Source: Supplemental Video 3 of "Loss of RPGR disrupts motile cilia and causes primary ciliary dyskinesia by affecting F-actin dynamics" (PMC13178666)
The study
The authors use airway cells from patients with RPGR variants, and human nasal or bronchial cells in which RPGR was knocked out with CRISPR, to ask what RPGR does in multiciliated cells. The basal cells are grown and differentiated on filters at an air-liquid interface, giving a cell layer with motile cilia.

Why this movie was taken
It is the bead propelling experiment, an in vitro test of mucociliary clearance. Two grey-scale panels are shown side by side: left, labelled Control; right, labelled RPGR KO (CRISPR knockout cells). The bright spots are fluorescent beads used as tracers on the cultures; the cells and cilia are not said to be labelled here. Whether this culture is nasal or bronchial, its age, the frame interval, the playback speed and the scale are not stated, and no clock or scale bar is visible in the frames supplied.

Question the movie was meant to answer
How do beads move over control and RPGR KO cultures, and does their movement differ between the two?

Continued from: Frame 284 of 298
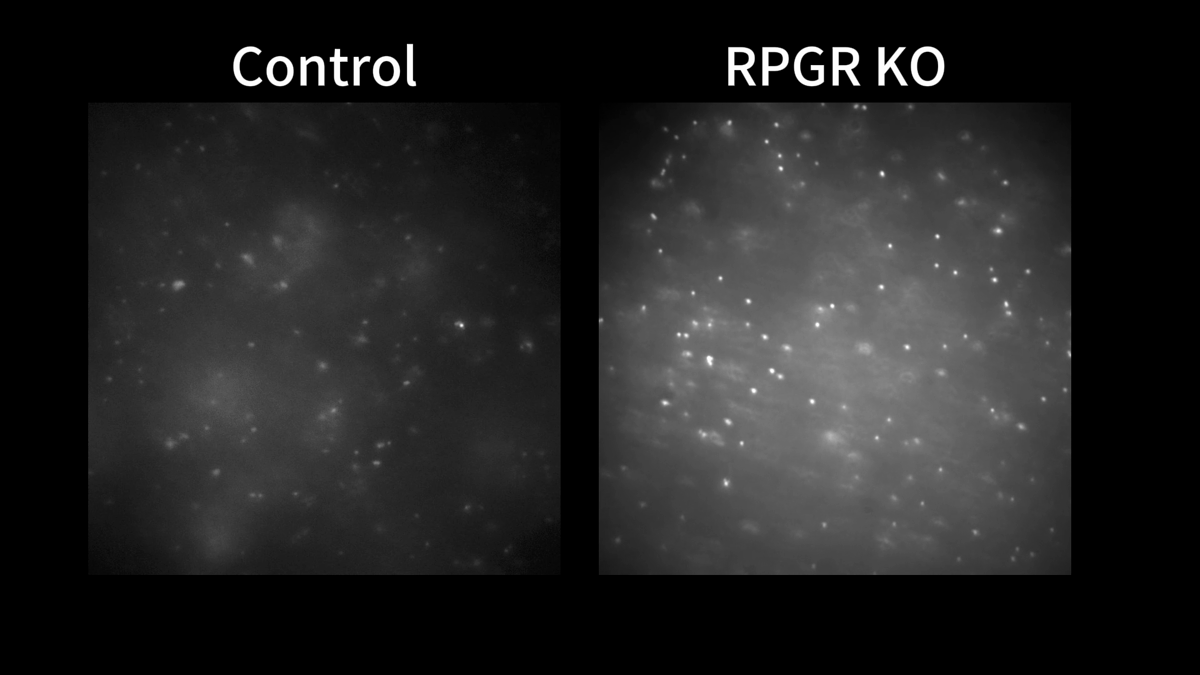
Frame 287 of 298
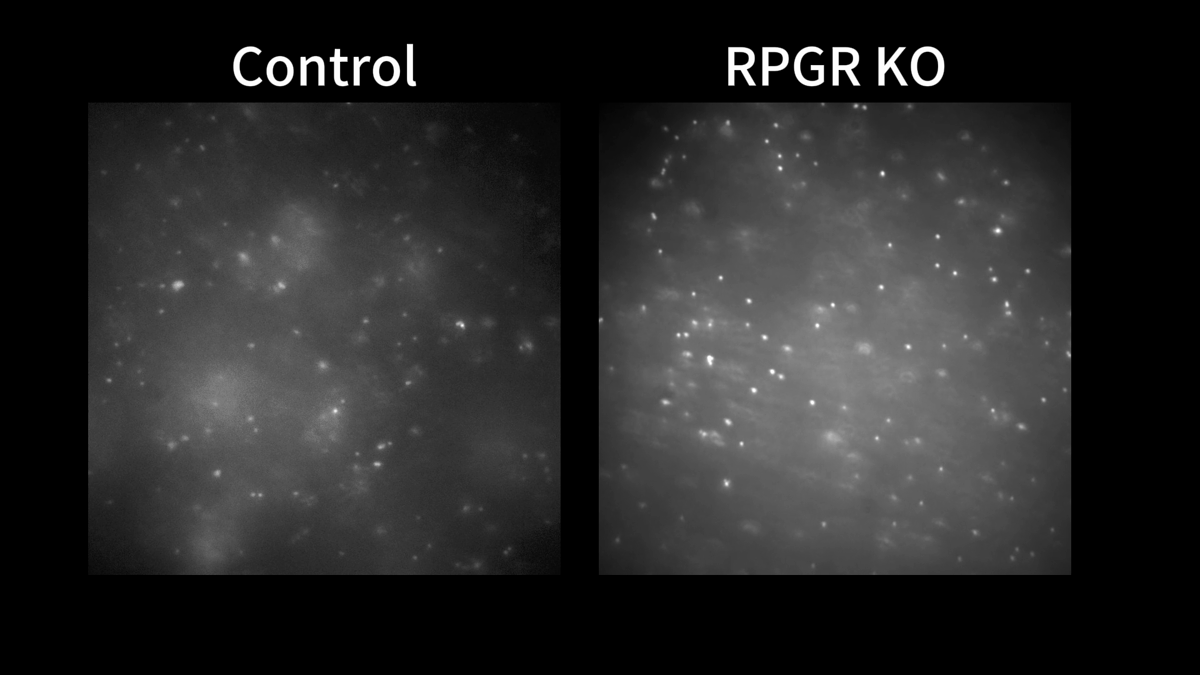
The control epithelium again moves its surface layer in opposed directions, now without the rightward nudge of the panel that masked the upper stream up to frame 284. Beside the upper haze, one bead slips left and slightly up and its lower neighbour edges left, while beads at the lower left and below the centre creep right, a few also slightly down. The upper stream's drive was therefore probably continuous. Most of the leftward shift comes in the last step, when both upper beads also change shape, so refocusing may exaggerate it. One bead right of the centre rises slightly, but the bright right-side bead stays still and no full return limb is established.

A lower-central bead sharpens abruptly without being carried far, so it has probably changed height in the mucus, or the focus has shifted.

The knockout epithelium holds its beads nearly fixed. Several edge rightward by barely more than jitter, opposite to the tiny leftward shift at frame 284, which fits small drift or random jostling better than sustained transport.

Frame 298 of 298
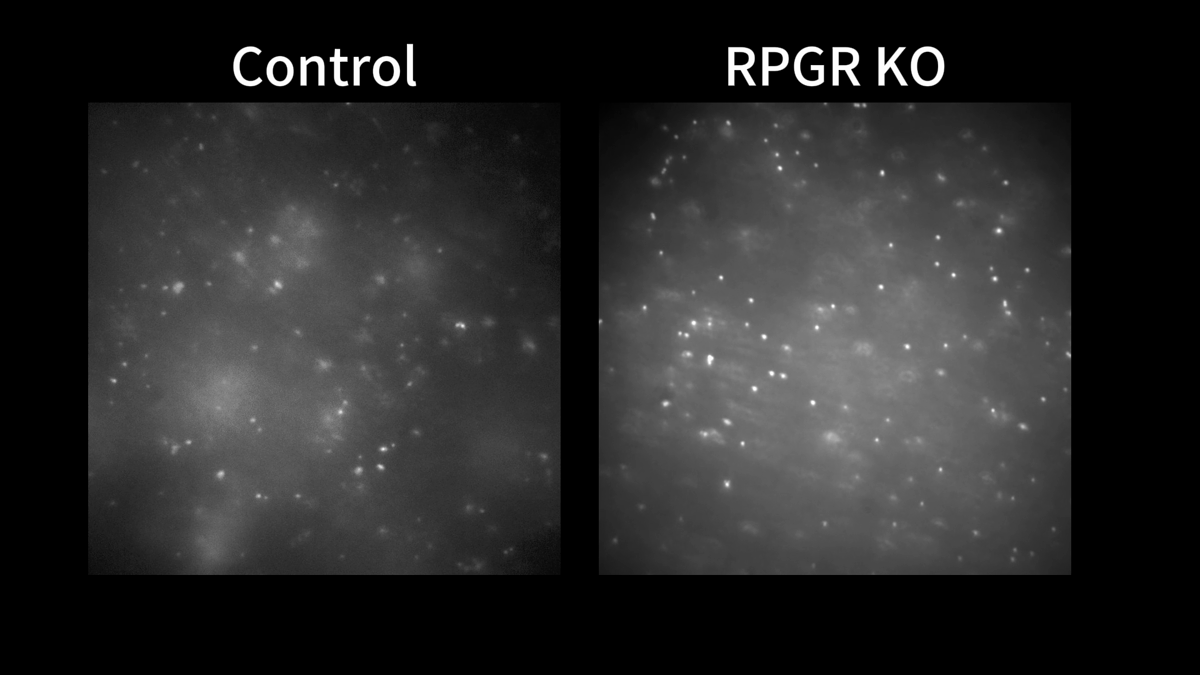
The control epithelium is still driving opposed streams when the movie ends. Two beads beside the upper haze slip left, while beads at the far left, low on the left and below the centre run right, several also down. The bright right-side bead stays put here. Over the whole movie it and several beads around it have risen only a little, so a weak, leaky return fits better than a closed swirl. The close pair travels right together, but its trailing bead brightens as its leader fades, so the two probably sit at changing heights in the surface layer.

The knockout epithelium holds its central group nearly fixed. One upper bead shifts left and another left of the centre moves right, each less than the fastest control beads and no more than random jostling would give.

Across the movie, control beads keep their direction and move with their neighbours, whereas knockout beads wander independently and go almost nowhere. These control cilia therefore sustain locally ordered transport and the knockout shows none that is organised. That supports impaired propulsion without RPGR in these fields, but bead paths cannot tell whether cilia number, length, beat, alignment or mucus is responsible.

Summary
In healthy airway epithelium, each multiciliated cell beats many motile cilia. When neighbouring cells align their beat, they push the surface liquid and mucus one way, and the beads report that net flow.

In the first two frames neither culture shows transport, because the interval is too short. By frame 40 the control epithelium is moving its upper beads leftward, left-side beads downward and lower beads rightward. These opposed streams continue at roughly the same pace to frame 298; an apparent upper lull near frame 284 was a small nudge of the whole panel. The lower-left stream is fastest, crossing about a tenth of the field per 100 frames, roughly twice the rate of the upper and lower-right streams. Many right-side beads rise slowly, but no bead completes a circuit and much of the lower stream leaves the field, so this is a lopsided, leaky swirl or a curved stream. Fixed hazy patches behind the moving beads argue against stage drift. Changing sharpness suggests that beads also shift in height.

The knockout epithelium kept its central group and left-side clusters recognisable from frame 1 to 298. Its typical bead ended less than 2% of the field width from its start, against about 12% for control at its tracked pace. Flickering brightness was not clearance.

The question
Control beads travel persistently and with their neighbours; RPGR knockout beads wander independently, with spread growing as in a random walk apart from a slight common drift. Frames 1, 97, 190, 251 and 298 show this best: the control arrangement is replaced, whereas the knockout arrangement largely persists. Frames 40 and 127 show the control directions. Single steps, such as 190 to 191, are uninformative.

The movie clearly answers whether movement differs in these two fields, and supports impaired propulsion without RPGR. Another bead movie from the same study shows the same contrast between its untreated panels. It only partly answers the wider question: this movie has one field per condition, and without time or scale there is no absolute speed. It cannot separate fewer, shorter, weaker or misaligned cilia from mucus effects. In one family with an RPGR variant, beat frequency was near normal while some members' beat was disorganised (PMC10968961), so lost coordination is a plausible cause but is not shown here.

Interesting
1. Control streams run in opposite directions within one field. Normal bronchial cultures form similar swirls where ciliary beat has a circular order (PMC5799192), so strong flow need not mean net clearance. I am confident of the opposed flow, less so of the cause here. Test: map bead paths over a wider area, then stain basal feet or image beat direction in the same cells.

2. Knockout beads are not rigidly stuck: they wander without the plateau that a tight tether would impose, yet near neighbours do not move together. Heat in a thick layer or cilia pushing without coordination could do this; shared flow fits poorly. Confidence is high for the lack of coordination, low for the cause. Test: wash off mucus, add fresh beads, and combine high-speed beat imaging with a dynein inhibitor and a cell-free control.

3. Control beads sharpen and fade while travelling, and some stay held beside moving ones. Flow may cross an uneven sheet, or mucus may be layered with sticky patches. Confidence is moderate for height changes, though refocusing could contribute, and low for layering. Test: fast three-dimensional bead tracking with labelled mucins, before and after washing.

